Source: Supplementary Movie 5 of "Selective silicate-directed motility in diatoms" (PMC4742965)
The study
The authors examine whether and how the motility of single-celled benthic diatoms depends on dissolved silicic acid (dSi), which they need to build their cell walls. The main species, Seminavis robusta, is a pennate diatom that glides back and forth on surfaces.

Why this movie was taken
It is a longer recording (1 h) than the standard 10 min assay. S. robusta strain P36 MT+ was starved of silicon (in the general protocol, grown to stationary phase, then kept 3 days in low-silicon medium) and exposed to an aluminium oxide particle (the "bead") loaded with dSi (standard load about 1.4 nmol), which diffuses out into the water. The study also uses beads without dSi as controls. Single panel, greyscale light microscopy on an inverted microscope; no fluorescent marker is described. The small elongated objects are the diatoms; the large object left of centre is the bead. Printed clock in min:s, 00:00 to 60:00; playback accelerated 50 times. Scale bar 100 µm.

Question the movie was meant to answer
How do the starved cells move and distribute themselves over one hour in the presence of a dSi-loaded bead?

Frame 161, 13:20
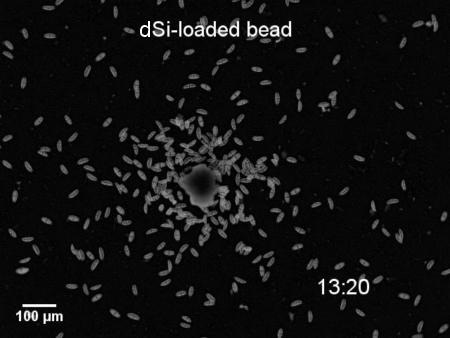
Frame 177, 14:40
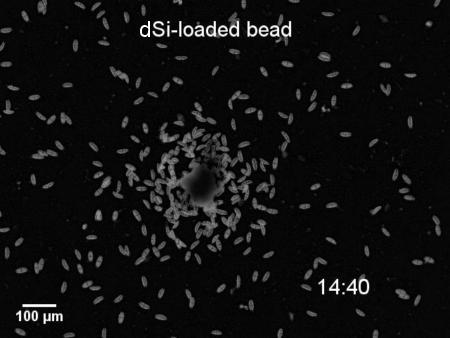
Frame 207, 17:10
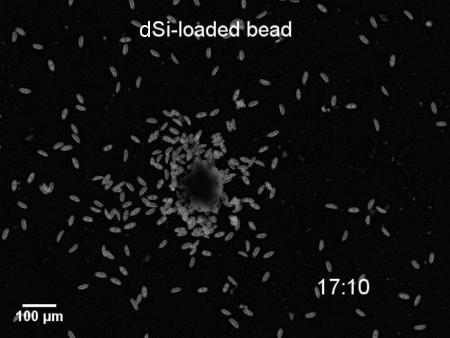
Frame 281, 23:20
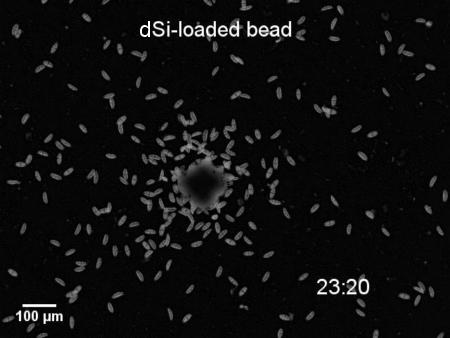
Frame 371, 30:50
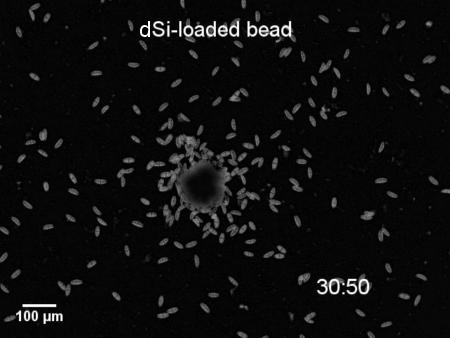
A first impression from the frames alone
Gatherers switch from fast gliding to long-term stillness beside the source, after about ten minutes. Frames show: my earlier comparisons found about 5% of cells here holding place and angle for two minutes at 09:00, about a third by 30:50 and nearly half at the end, with no such rise farther out. Several positions left of and above the bead match between successive late frames. Established: other work reports S. robusta speeding up around dSi and slowing to recover at nutrient hotspots. Inference: a delayed, local switch from search to uptake, perhaps with resumed wall formation, turns a dynamic crowd into a settled one. Mucilage build-up, crowding or attachment to older trails could also immobilise cells.

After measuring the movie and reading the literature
Diatoms park beside a silicon source
In one recording, the share of starved diatoms standing still near a silicon-loaded bead rises after about a quarter of an hour, as the authors' own movie legend says, but most stops last only minutes and a similar or larger share stands still around a bead with no silicon.

The finding is already in print: the legend of this movie says cells 'were observed to stop moving around ~25 min', as after bulk silicic acid, and a later paper says cells stop in silicate gradients once they locate a maximum. Two things limit what can be added. The tests of cause (silica dye, uptake, bead removal) cannot be run on a movie, and the silicon-free control is not clean: 45-46% of its cells also stand still at 8-32 min. There is one dish of each kind, and they differ from the start.

What is seen: starved Seminavis robusta cells rush to the loaded bead, and 50-200 µm from it the number holding place for two minutes goes from 5 at 9 min to 20 at 21.7 min and 24 at 30 min. Chance gives none, and injected parked cells are all found. The share rises from 7.7 of 111 cells to 21.6 of 57, at all three thresholds, while farther out it shows no lasting rise.

Three details of the first reading change. The switch falls at 13-25 min. The number of parked cells then levels off, and the share climbs a little more because gliders leave. And long-term stillness is a minority: of 143 stops the median is 3.5 min and 23% pass ten minutes, or 40-45% if broken stops are joined.

The rate of stopping near the bead triples, from 19 stops in 765 glider-minutes to 60 in 762, and is then about twice that of the control field (41 in 991). The excess over the control's own near-bead ring rests on seven control stops and is not established. Near-bead stops also end about twice as fast as control stops, so more frequent stopping yields no more stillness than in the control. A delayed response to silicic acid is the best reading, in line with the authors' bulk test, where the motile share falls from about 85% to about 5% in an hour. A partial return to ordinary pausing after early suppression remains possible: at 8-16 min near-bead stopping is half the control rate.

Crowding is a weak rival. Stopping is rarest at peak density, though from 16 min on stops begin where cell cover is 8-10% above average. Late in the hour the control's still share falls, but by how much depends on the method (0.08 to 0.35).

Feeding, wall building and satiation are untested. Useful next: replicate one-hour loaded and control dishes at full frame rate, with cells followed from arrival to stop and a silica dye.

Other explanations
1. Recovery of an ordinary stopping rate after the bead first suppressed stopping (about 25%). For: the near-bead rate at 8-16 min is half the control's (19/765 against 26/520; ratio 0.50, 0.27-0.90; joined 0.52, 0.27-1.0), and the final share (0.37) does not exceed the control plateau. Against: at 16-32 min the near-bead rate overshoots the control field about twofold; far cells in the same dish do not rise to control level.
2. Crowding or jamming (about 10%). Against: onset is rarest at peak crowding, and share rises as density falls. Slightly for: from 16 min on, stops start where local cell cover is 8-10% above average (1.94 against 1.80; 1.71 against 1.59; 1.60 against 1.45), with no excess at 8-16 min (1.94 against 1.97). The packed rim at 0-50 µm was not tested.
3. Departure of gliders: accounts for the share rise after about 30 min, not for the rise in count from 5 to 24 before it.
4. Mucilage or old trails (about 5%): not testable here; most stops end within minutes, against permanent glue.
5. Artefact or chance overlap: no support; 0 rotation hits, full recovery of injected cells, threshold-independent.

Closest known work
PMC4742965 (source, opened): states the stop at about 25 min in this very movie. Left as new: radial profile, stop durations, and the high still share in its own control.
PMC6331598 (passages opened): same species; 'cells either stop moving in dSi gradients due to the successful localization of local maxima', citing earlier work. Same claim; no stop counts in the passages read.
PMC6460271 (passages opened): same species, phosphate; cells 'slow down and recover' after locating hotspots; bulk phosphate slows cells in 1 h, but speed doubles near phosphate beads after 45 min. Other nutrient, and speed rather than stops.
PMC11962607, PMC13056149 (abstract openings only): gliding mechanics, not nutrient stopping.

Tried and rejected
Raw pixel persistence was distorted by dim debris and by a mask that removed anything parked all hour; replaced by cell-shaped objects and shape matching. The late control depends on the method: at 44-58 min its 50-200 µm share is 0.35 by linked stops, 0.24 by objects at thresholds 38 and 45 and 0.08 at 55, and 0.10 by strict shape matching to 57 min, so a late dSi excess is likely in direction but uncertain in size (near dSi 0.23-0.40 by the same methods). My first version said joining broken stops removes the excess of stopping over control; that was wrong, since joining lowers the control rate too. Arrivals were not tracked (decoded frames 10 s apart). Movies 2, 3 and 6 are too short. Searches, limited to open PubMed Central titles and abstracts, found no other measurement of stop durations at a silicon source.

